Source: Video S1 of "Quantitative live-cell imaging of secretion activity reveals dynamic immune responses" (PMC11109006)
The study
The authors develop a method to follow cytokine secretion from single living immune cells over long periods. Cells sit in open-topped nanoliter wells (80 µm sides) whose glass floor carries capture antibody; secreted cytokine caught there is stained by fluorescent detection antibody in the medium and imaged by TIRF microscopy.

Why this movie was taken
It tests the image analysis on one well holding a mouse group 2 innate lymphoid cell (ILC2), expanded in culture from adipose tissue and stimulated with IL-2 and IL-33. Upper left: bright field. Lower left: cumulative secretion signal (CSS) for IL-5, meaning all signal built up on the floor so far. Lower right: deconvoluted secretion signal (DSS), computed from CSS by correcting for antibody staining kinetics to estimate secretion at each time; negative values are set to zero. Both are pseudo-coloured, with unnumbered colour bars. The magenta outline is the cell shape from bright field. Printed interval 1 min; the clock runs from 0.00 to 16.93 h. Scale bar 50 µm.

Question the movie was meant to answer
Where and when does IL-5 signal appear in the well, and how do the two signal maps relate to the cell's position over time?

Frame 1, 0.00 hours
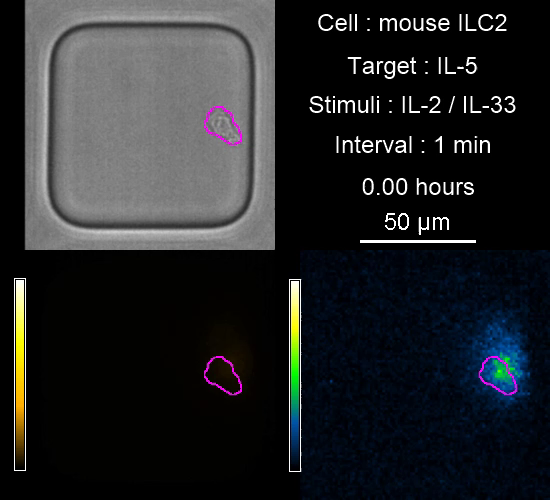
A single ILC2 is already releasing IL-5 at clock zero, so this is probably not the true onset of its response. ILC2s are tissue-resident lymphocytes without antigen receptors. From other work, IL-33 signals through ST2 and MyD88 to NF-κB and MAP kinases, while IL-2 acts through STAT5; together they drive *Il5* transcription. New IL-5 passes through the ER and Golgi and leaves in vesicles, and in tissue it supports eosinophils.

Here, secreted IL-5 diffuses until antibody on the glass captures it, and detection antibody then makes it visible. CSS therefore keeps a record of past release, whereas DSS estimates current release. The experiment asks whether release is steady or comes in bursts, and whether its source follows the cell.

The cell lies near one side wall, roughly 20 µm long and tapered at one end, a shape that suggests a crawling lymphocyte, though one frame cannot show movement. DSS peaks beneath the cell and at its wall-facing edge, with a weaker halo extending beyond the outline. The halo probably reflects IL-5 diffusing before capture, or a recent change in cell position. CSS is barely above background and lies mostly beside the cell, so little IL-5 has yet accumulated on the floor relative to the display range.

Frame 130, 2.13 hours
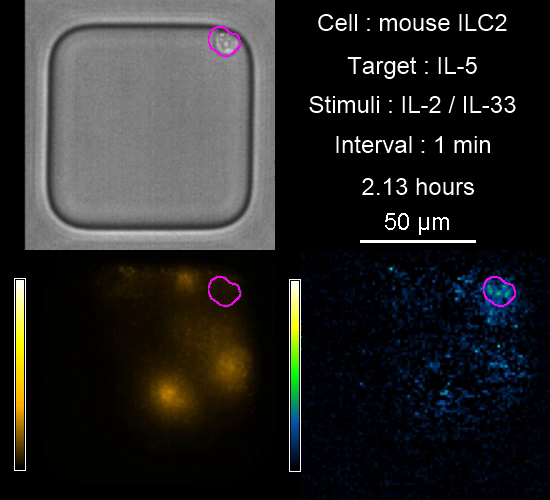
The ILC2 is crawling and depositing IL-5 along its route, so release is neither confined to one place nor apparently steady. The cell leaves the side wall within minutes, rests near mid-well until about 1.0 h, stretches into a long, tailed form while covering roughly 40 µm in 4 min to another wall, then follows that wall to its present corner, confirming the motility suspected earlier. Actomyosin-driven amoeboid crawling probably underlies this.

The opening DSS map stays unchanged for several minutes and then jumps at 0.10 h over ground the cell has already left, so the first strong signal is probably a start-up effect of the calculation. After that DSS travels with the cell: it is weak on arrival mid-well, climbs to a peak near 0.9 h, collapses during the dash, then peaks twice at the new wall, near 1.25 and 1.53 h. It is low by 1.9 h although the cell is resting in the corner. Pulsed exocytosis could explain this, although changing contact with the glass could also alter capture.

CSS retains separate deposits at earlier stops, and the mid-well deposit about doubles in the hour after the cell leaves, consistent with slow antibody staining. Weak DSS speckle over these deserted sites is probably residual correction error rather than new release.

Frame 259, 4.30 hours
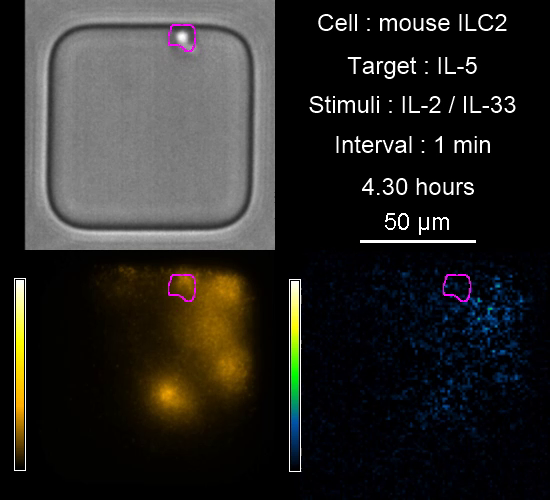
The ILC2 has gone from local IL-5 release to almost no detectable deposition, and the drop coincides with the cell leaving the glass. In the corner DSS rises to a clear peak at 2.40-2.57 h. From about 3.1 to 3.8 h, while the cell flattens and crawls into the well, DSS is only moderate and is spread over the ground it has just covered, often concentrated toward one end. That could mean polarised exocytosis, or IL-5 left behind as the cell advances.

At 3.87 h the cell reaches the wall, about 35 µm from its 3.60 h position, and turns highly refractile and blurred. It stays so to 4.30 h but keeps switching between round and elongated shapes, so it is probably active and raised off the floor, perhaps on the wall. This restlessness argues against mitotic rounding or injury, and neither division nor fragmentation is visible. DSS beneath it falls to about a tenth of its earlier level, so IL-5 is probably not reaching the capture antibody, although a real pause in secretion would look the same.

A DSS patch persists at 3.93 h where the cell had been, then fades, probably from late release there or imperfect staining correction. CSS now merges the corner and side-wall deposits, and its slow further rise is mostly over old sites, as expected from continued staining.

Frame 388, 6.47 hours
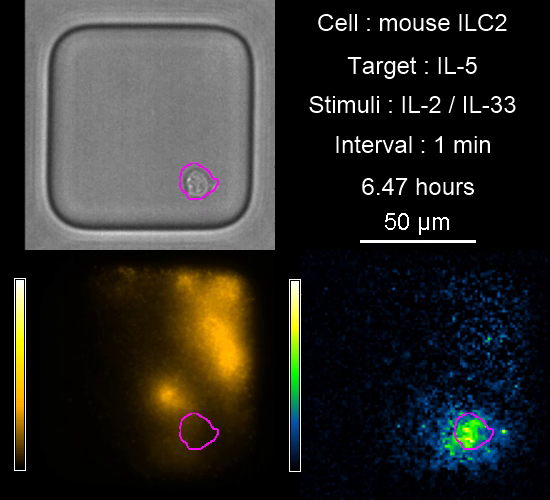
The ILC2 settles back onto the glass and IL-5 signal returns within minutes, so the blank period was reversible and probably owed much to lost contact with the capture surface. The cell is still refractile at 4.47 h, spread and in focus by 4.50 h, and DSS is clear beneath and behind it by 4.57-4.60 h. Signal dips again at 4.67-4.73 h while the cell darts along the side wall, returns by 4.77 h and is strong at one end by 4.97-5.00 h. Release that had stopped and restarted by chance at touchdown is possible but less likely. One cell remains, with no division visible.

DSS weakens by 5.37 h. The cell then travels about 50 µm in 22 min, with a short stop part-way that gives its own DSS spot, and slides along the end wall, leaving a DSS trail with little signal beneath it, as expected if it releases IL-5 while crawling and detection lags behind. From 6.1 h it turns back and stays local, and DSS climbs steadily to 6.47 h, when it is strong beneath the cell with a halo suggesting diffusion before capture. Output appears to be rising, since signal here already exceeds that of the earlier side-wall stay.

CSS has intensified along the side wall, recording the earlier release, but remains faint under the present source. The mid-well deposit has stayed put, consistent with stable capture.

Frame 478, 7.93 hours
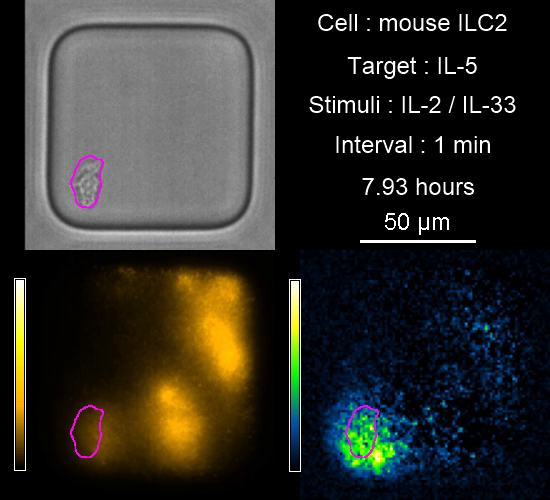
The ILC2 has stepped up its IL-5 output and holds the higher level while it crosses the well. DSS averaged over the cell's surroundings is now about three times its typical value of the first six hours, and CSS summed over the floor climbs roughly two and a half times as fast as it did early on. The rise began while the cell stayed near the end wall, so a change in position or speed alone does not explain it. Delayed build-up of *Il5* mRNA or of the secretory machinery under IL-2 and IL-33 is a plausible cause, but nothing here reports it.

The cell turns back from the end wall, passes the old mid-well deposit by 6.93 h, covers about 25 µm by 7.20 h and then lingers near another corner. Strong DSS often lies where the cell has just been: behind it at 6.93 and 7.20 h, and again at 7.73 and 7.93 h. This favours IL-5 left behind, or capture and detection delay, over a fixed secretory pole. DSS peaks beneath or beside the cell at 7.47-7.70 h, as slower travel concentrates capture. The elongated cell at 7.70 h also argues that stretching itself does not stop secretion.

CSS gains a lobe extending the mid-well deposit over the ground occupied at 6.47-6.93 h. It stands out after the cell leaves, while the new corner is still faint.

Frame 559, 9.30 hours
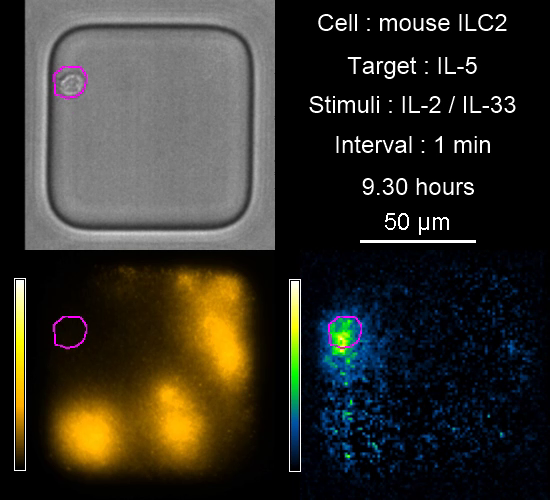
The ILC2 keeps releasing IL-5 for another hour in one neighbourhood, then carries its source away along the side wall. From 7.93 to 9.07 h the cell shuffles around the corner, repeatedly changing shape, while DSS stays strong beneath or beside it apart from short dips near 8.73 and 8.90 h, when it is pressed into the corner. This looks like sustained secretion with brief fluctuations rather than isolated bursts.

Between 9.10 and 9.17 h the cell jumps about 27 µm along the wall, most of a 37 µm journey completed by 9.30 h. It is refractile at 9.17-9.20 h and DSS beneath it falls to a fraction of its corner level, then recovers by 9.27-9.30 h as the cell comes back into focus. This repeats in miniature the refractile episode near 3.93 h and supports the idea that signal is lost when the cell lifts from the glass, although fast travel also spreads IL-5 thinly. The compact outline at 9.30 h, with DSS peaking toward its trailing side and a sparse trail behind, shows that shortening alone does not abolish the signal.

CSS now contains a dense corner deposit, which was faint at 8.17 h and grew through the stay. CSS under the cell is still near background, so the two maps separate past from recent release.

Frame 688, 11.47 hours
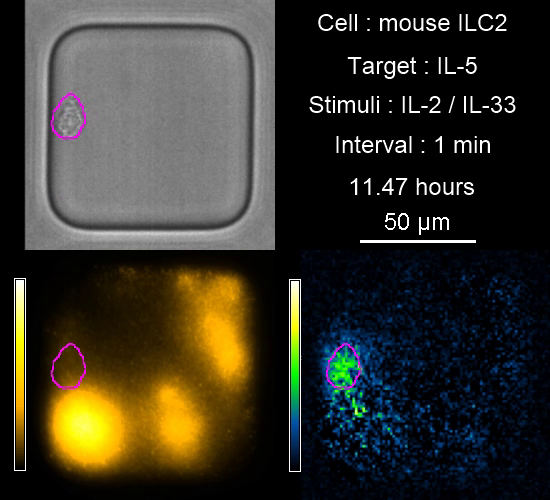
The ILC2 returns to its earlier corner and releases IL-5 there in a fluctuating series of strong phases rather than one surge and decline. It travels about 40 µm back along the wall, is again refractile with little DSS beneath it at 9.37-9.40 h, and regains signal by 9.47-9.53 h once settled. At 9.93-9.97 h DSS reaches the top of the display range at the cell; by 10.00 h the cell has moved toward the corner and the patch stays on the ground it has just left. That fits IL-5 deposited minutes earlier better than a secretory pole.

DSS peaks again near 10.25 h, sinks to about half that by 10.83 h and rebounds by 11.00 h. At 11.10-11.17 h it drops sharply for several minutes, then recovers by 11.27 h. The cell is nearby, in focus and not refractile, so neither travel nor lifting explains the drop. Secretion may have dipped, but faint signal appears along the opposite wall at the same moment, so a small calculation error over the bright deposit may exaggerate it. The cell then jumps about 21 µm up the wall by 11.43 h, and by 11.47 h has moderate DSS beneath it and patches behind.

The repeat visit makes the corner the strongest CSS deposit, while the brief 9.30 h stop left only a faint trace. CSS therefore reflects both secretion rate and time spent at each place.

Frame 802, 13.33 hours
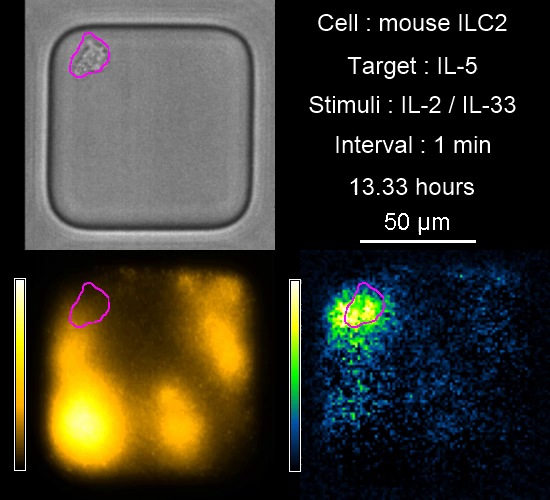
The ILC2 releases IL-5 in two strong phases separated by a dip of several minutes, carrying its source to the corner at the other end of this wall. DSS strengthens by 11.53 h and stays strong to about 12.2 h while the cell lingers. It weakens from 12.30 h and is low at 12.40-12.43 h, when the cell, compact against the wall, jumps about 20 µm in 2 min; the remaining signal lies mainly over the ground it has left, probably as residual capture and staining there.

DSS is strong again at the new position by 12.53 h, so detection catches up within about 6 min of the move. The fall had begun before the jump, so travel can explain only part of the dip. At 12.63 h the cell is briefly round and somewhat refractile, yet DSS remains clear beneath it, so brightening in bright field does not always mean lost contact. DSS eases slightly by 12.70 h, then intensifies as the cell spreads near the corner by 13.03 h and remains high at 13.33 h, with slower travel concentrating capture.

CSS now extends the old corner deposit along the wall, recording the 11.47-12.07 h stay, while the current corner remains faint.

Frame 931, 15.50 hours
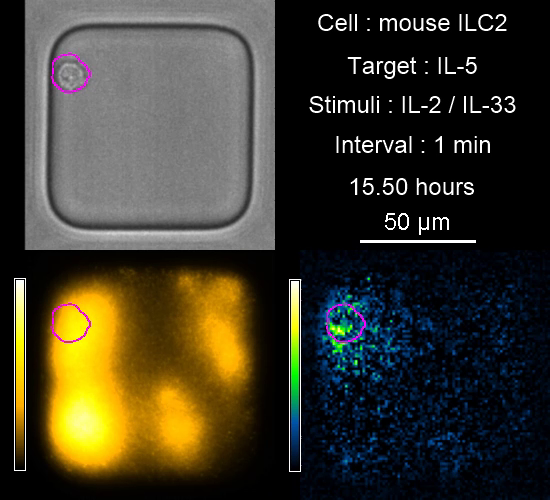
The ILC2 sustains strong IL-5 release for about an hour and a half, then shifts to a lower, more uneven output. It lingers near the corner to 14.07 h, changing from compact to elongated while DSS stays high beneath and beside it, then moves about 17 µm back along the wall by 14.43 h. There DSS spans both its new position and the corner side it has just left, again fitting capture and detection lag.

DSS remains strong to 14.90 h, drops briefly near 15.00 h as the cell stretches across the floor, and partly recovers by 15.10 h. The cell becomes round at about 15.20-15.33 h yet still gives DSS, which then brightens at 15.37 h as it extends a lobe. Signal is low from 15.43 h, including at 15.50 h, when the cell is round again, in focus and not refractile. The sequence does not match shape to release, so rounding is unlikely to cause the decline, and this differs from the refractile episode near 3.93 h. A gradual fall in secretion is more likely; a small loss of contact cannot be excluded.

CSS now records the corner stay and return as a bright deposit joined to the older one, while deposits elsewhere stay put.

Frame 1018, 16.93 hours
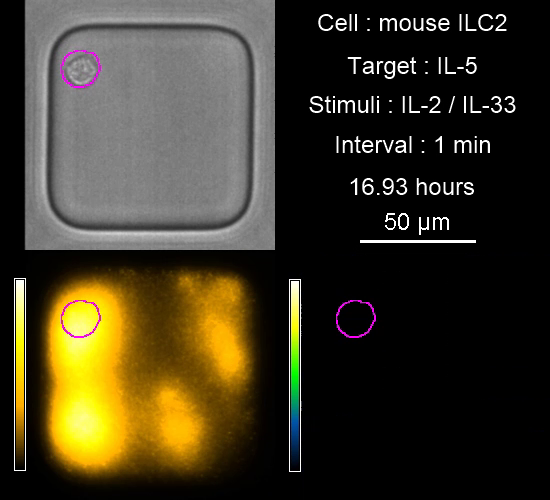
The ILC2 goes on releasing IL-5 to the end, but at a lower and slowly falling level than before 15 h. DSS brightens beneath the cell and on its wall side at 15.70-15.77 h; a faint strip appears along the wall far from the cell in the same few minutes, so part of that rise is probably calculation error over the bright deposits. The cell keeps changing shape, with a lobe at 16.00 h and a tapered form at 16.23 h, staying within about 17 µm. This argues against serious injury, and no division is visible.

DSS is moderate around the cell near 16.1 h and fades by 16.7-16.9 h, to roughly half of its level in the 13-14 h phase. CSS also gains signal more slowly than before, which supports a real decline in secretion. The cell is then round yet still gives signal, so posture and release are only loosely linked. Waning drive, limited stores or saturated local capture could each contribute.

At 16.93 h the whole DSS map is blank, including background speckle. This is almost certainly the end of the calculation, which probably needs later frames, and not a stop in secretion.

CSS beneath the cell now matches the older corner deposit: by staying put, the cell lets past and recent release overlap, whereas travel separated them.

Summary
This single ILC2, driven by IL-2 and IL-33, crawls around its well while releasing IL-5, which diffuses briefly, is captured on the glass and is then stained. CSS stores this history, whereas DSS estimates recent release. IL-5 is already detectable at 0.00 h. Output is low for the first six hours, with short peaks mid-well near 0.9 h, at the next wall near 1.25 and 1.5 h, and in the corner near 2.5 h. From 3.87 to 4.47 h the cell is refractile, restless and probably raised off the floor, and deposition nearly stops; it touches down at 4.50 h and signal returns within minutes. From 6.1 h output rises and by about 6.5 h settles near three times its earlier level, which it holds, with dips lasting minutes, until about 15 h. During this it crosses the well, works one corner, makes a short trip along the wall at 9.30 h, returns, and moves to the next corner by 13 h. Output then declines to roughly half by 16.9 h. No division or death is visible.

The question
The movie answers this well for where signal appears and reasonably for when. DSS appears beneath, beside or just behind the cell and follows it with a lag of a few minutes. CSS stays where the cell has lingered and lags far more: the mid-well deposit nearly triples after the cell leaves at 1.0 h, with half of that rise taking about an hour. The 9.30 h frame shows the difference best: DSS surrounds the cell while CSS there is near background and older deposits remain. By 16.93 h CSS is bright beneath the settled cell. Limits are residual DSS over deserted sites, lost capture from a lifted cell, brief map-wide errors over bright deposits (11.10 and 15.70 h), an unchanging DSS map in the first minutes, and the blank final map, probably a calculation endpoint.

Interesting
1. DSS nearly vanishes while the cell is refractile (3.87-4.47, 9.17-9.20 and 9.37-9.40 h) and returns within minutes of settling. Lost capture from a lifted cell is the simplest reading, but adhesion could also switch secretion. Other, shorter brightenings (8.83, 12.63 h) keep their signal. Confidence is high that contact affects the detected signal, low for an effect on secretion. Test with interference reflection, a vesicle-fusion reporter, and capture antibody on the walls as well as the floor.

2. DSS often peaks behind the moving cell (6.93, 7.20, 9.30, 10.00 h), and is best matched by where the cell is or was a few minutes before. This could mean rear-directed exocytosis, but capture and detection lag is more likely. Confidence in the pattern is high, in polarity low. Image Golgi and IL-5 vesicles live, and move a source of known IL-5 output as a control.

3. Output steps up near 6 h, stays high for about eight hours and then declines, despite stimuli that were presumably present throughout; short dips (11.10, 12.40 h) ride on top. Delayed transcription, growth of secretory capacity and later loss of signalling could cause the slow trend, while the dips may be partly travel or calculation error. Confidence is high in the trend for this cell, low on mechanism. Combine an *Il5* transcription reporter with secretion imaging in many cells, and block translation or ER-Golgi transport.

